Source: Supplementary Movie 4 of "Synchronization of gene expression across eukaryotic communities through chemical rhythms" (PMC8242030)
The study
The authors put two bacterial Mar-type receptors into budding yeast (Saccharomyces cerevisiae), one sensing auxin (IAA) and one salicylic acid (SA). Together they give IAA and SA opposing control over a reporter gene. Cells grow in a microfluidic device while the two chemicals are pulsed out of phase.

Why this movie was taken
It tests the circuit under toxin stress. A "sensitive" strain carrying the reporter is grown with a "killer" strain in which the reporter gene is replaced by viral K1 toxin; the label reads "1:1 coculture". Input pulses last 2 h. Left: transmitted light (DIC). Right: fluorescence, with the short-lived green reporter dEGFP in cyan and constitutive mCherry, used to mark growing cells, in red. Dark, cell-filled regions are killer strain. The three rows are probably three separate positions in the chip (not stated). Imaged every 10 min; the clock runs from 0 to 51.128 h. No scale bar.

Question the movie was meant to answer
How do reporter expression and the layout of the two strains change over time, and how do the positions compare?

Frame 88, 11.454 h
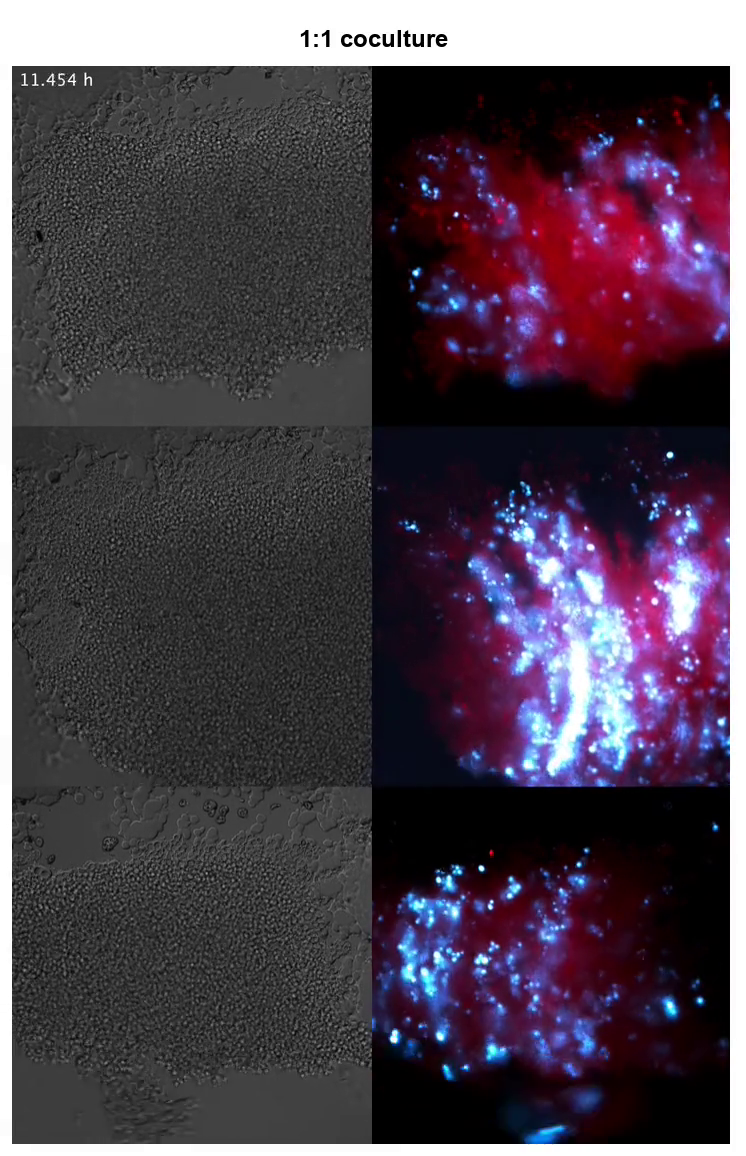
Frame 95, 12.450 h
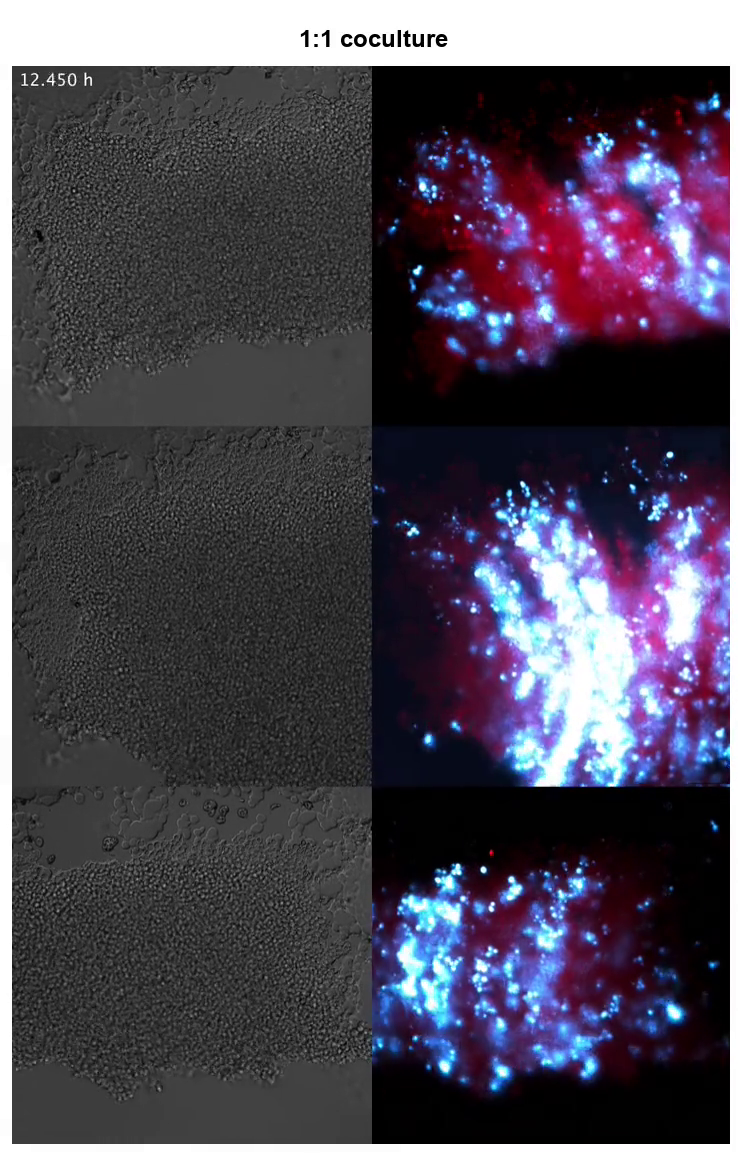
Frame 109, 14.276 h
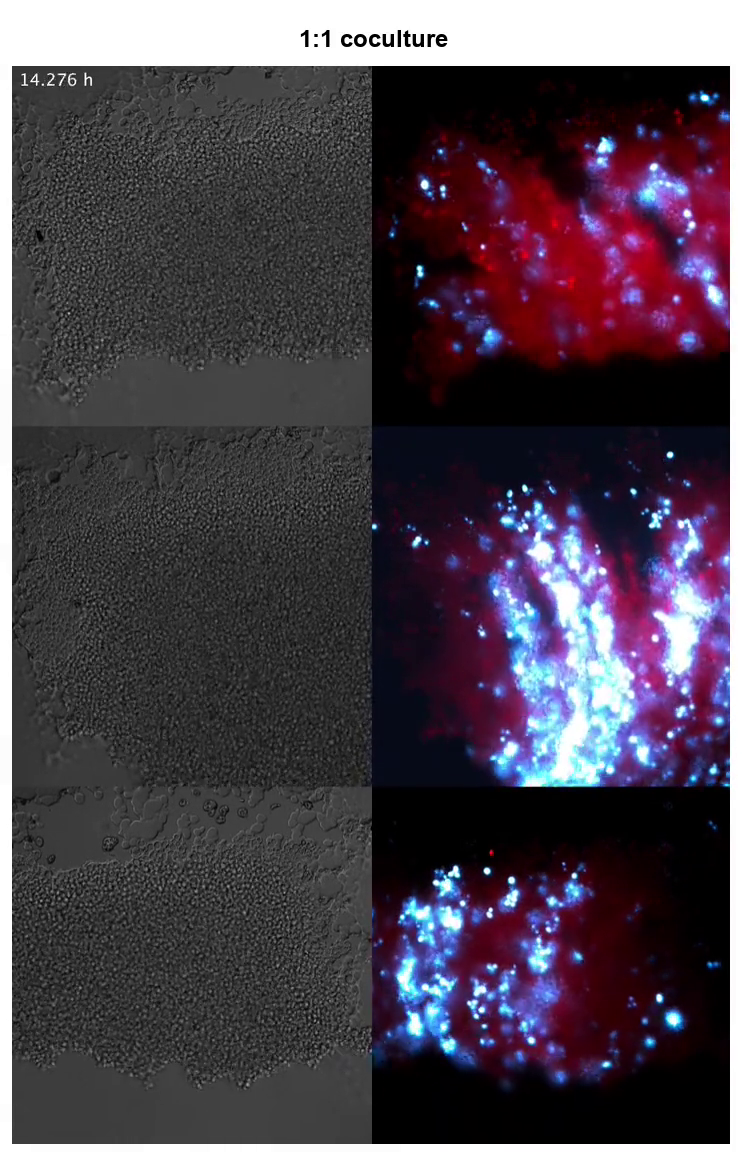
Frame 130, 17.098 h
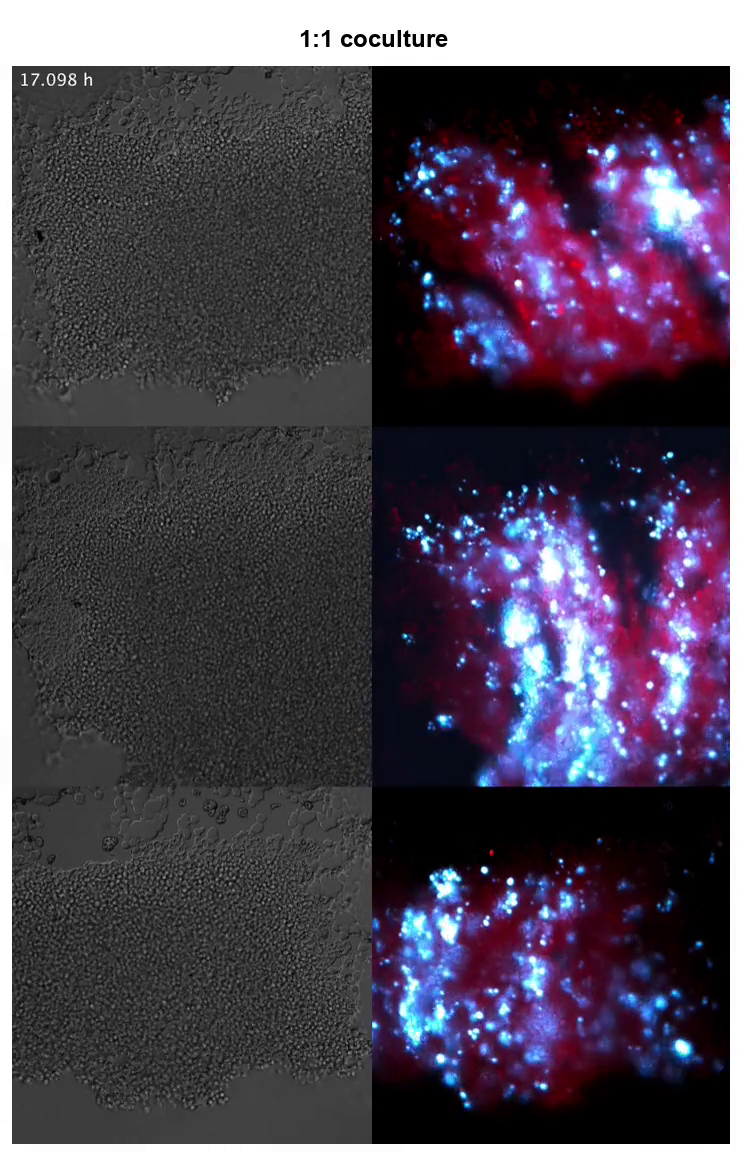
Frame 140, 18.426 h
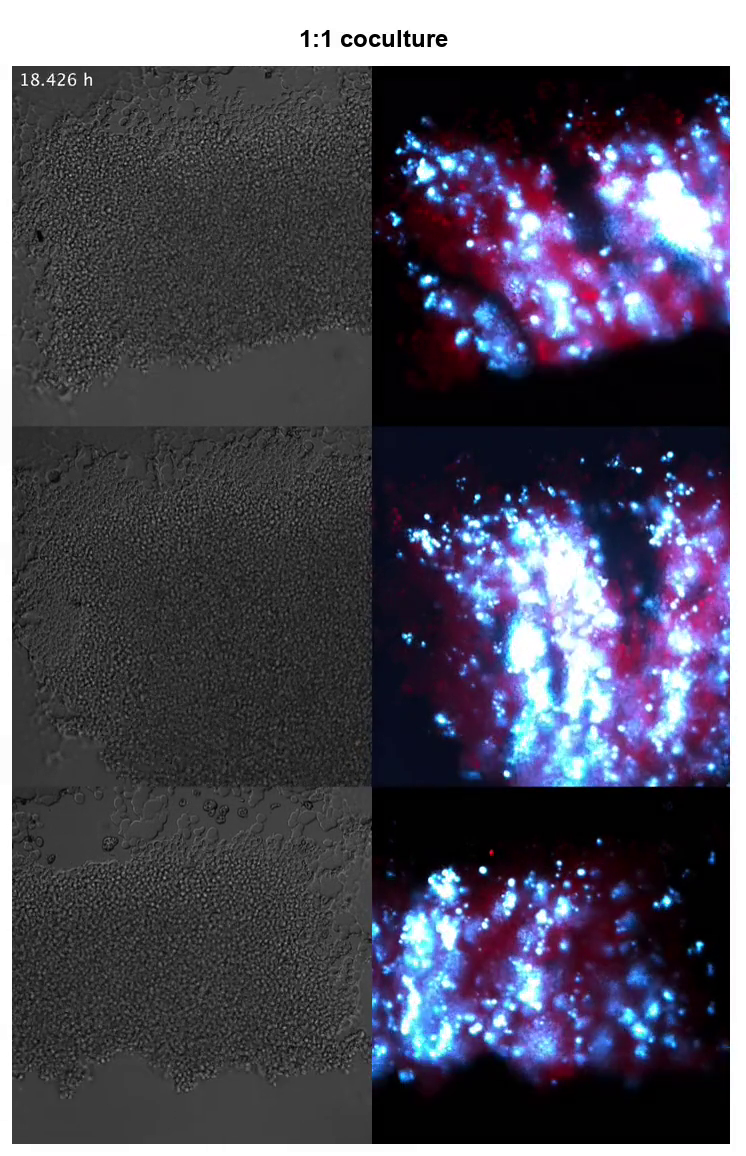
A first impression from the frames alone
An mCherry-positive, weakly responding population comes to occupy the bottom colony's centre. Seen: widespread dEGFP at the on phases near 12-18 h gives way to a mostly mCherry-only centre by the peaks near 40 and 48 h, while rear-margin and far-flank cells still light strongly. The input is therefore still reaching that position. Inference: either the centre's growth state weakens the response, or lineages with a weak, silenced or broken circuit are outgrowing expressing ones. The second would be circuit evolution within two days.

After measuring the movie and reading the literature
Stalled yeast fade out of the circuit
In the bottom yeast colony the centre nearly stops growing and cell patches already there gradually stop lighting up on cue while their constant red label stays bright, so late on this looks like fading in place rather than a takeover by broken cells; the cause is untested.

Untested first: nobody recovered, re-induced or sequenced these cells, single cells were not tracked, and neither nutrients nor inducer were measured. The cause stays inference.

The fading itself is seen. In the bottom colony's centre, peak green signal falls from 118 at 12.8 h to 6 at 49 h while red rises from 74 to about 130. The rear margin falls only from 54 to 36, so pulses still arrive there. The far flank brightens until 40 h; loss of cells near 43 h precedes its later drop. The front, bordering open space, fades like the centre.

'Outgrowing' does not fit the later phase. DIC flow slows from a 5.3 h doubling time to over 40 h. Of 26 bright patches followed from 32.4 h, 23 stay in view and fall from 97 to 12; none of the retained patches ends above 30. Cells there mostly dim in place, though a patch holds several cells and a hidden layer could differ.

Does stalled growth explain it? Partly. Across 18 positions in three movies, 10 of 11 slow-ending centres fell below half their maximum, against 2 of 7 faster ones (threshold chosen afterwards), and final response correlates with late growth (0.61, p 0.007). Against it, the correlation within the middle and top colonies is not significant, the top colony loses over half its peak while growing steadily, one Movie 2 colony halves while expanding faster, and nearly still rear cells respond. I put a growth-state cause at about 55 %.

Toxin is not required: 9 of 15 killer-free centres fade. The full pattern, with the rear holding up better, appears in 7 of those 15, so it is common rather than universal. A rise in red is not general either.

A genetic contribution remains open early on. The circuit rides on multicopy plasmids while mCherry is integrated, and one of three columns faded before the stall was complete. Plating endpoint cells for the plasmid markers and re-inducing them would decide it.

The paper shows whole-community, detrended traces; Fig. 5, Supplementary Fig. 15 and the other figures opened make no regional comparison. Its use of mCherry to mark growing cells deserves caution, since red is highest after growth stalls in 2 of 3 colonies here. The nearest opened paper, PMC6624017, already shows growth arrest and position-dependent expression in packed yeast. What remains is a synthetic circuit's gradual fade within such a colony: a new case of a known kind, of modest interest.

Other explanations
1. Plasmid loss, copy-number spread or broken lineages as main cause (about 18 %; contributing early, about 40 %). For: three 10-30 copy episomal plasmids against integrated mCherry; columns keep distinct identities; middle column fades at 12.8-25 h while flow is appreciable; top colony and Movie 2 8h-0 fade while growing. Against: graded dimming in followed patches, little division after 24 h. Untested: plasmid content, re-induction.
2. Inducer, galactose or nutrient supply failing in the packed region (about 12 % as a separate cause; may underlie the stall). For: centre stalls, rear and flank respond. Against: the front, bordering open space, fades too. Untested: concentrations.
3. Killer cells mistaken for red-only cells (about 5 %). Against: the paper shows killer as dark; red centres occur without killer. Killer background is not stated.
4. Toxin injury (about 5 %). Against: 9 of 15 killer-free centres fade too; flank cells beside the dark area respond strongly to 40 h.
5. Optical: focus, thickening, bleaching, scaling (about 5 %). Against: flat DIC contrast and responding rear margin. For: drop in red fine texture.

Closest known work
Nearest opened: PMC6624017 (eLife 2019), packed yeast monolayers stop moving away from nutrients and expression follows position. What is left as new: a pulsed synthetic circuit fading over cycles in a stalling colony while constitutive mCherry persists.
PMC11809470 (opened): constitutive GFP rises with growth-induced pressure; no inducible circuit.
PMC13682124 (opened): burdensome 2-micron plasmid reporter declines over about 140 generations, with early non-heritable heterogeneity; nearest to the evolution rival, many more generations.
PMC9711524 (opened): same lab's circuit and normalisation; passages read describe no central fade.
PMC10853785, PMC12140628 (abstracts only): growth feedback can weaken circuits.
PMC10589675 (abstract only): related auxin circuit.

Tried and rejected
Duplicate frames as false stalls: removed. First time plot used frame number as clock: discarded. Integer-pixel flow too coarse: replaced by sub-pixel flow. Flank flow slope irregular, 0.03-0.11 per h to 42 h: weak evidence that it kept growing. A front-to-rear travelling fade, expected for replacement from the column source, was not clear. Uniform bleaching or focus loss rejected as sole cause. Toxin as a required cause rejected. My earlier statements that rear cells are nearer the medium and that fading is only interior are withdrawn: the first was not measured and the front fades too.

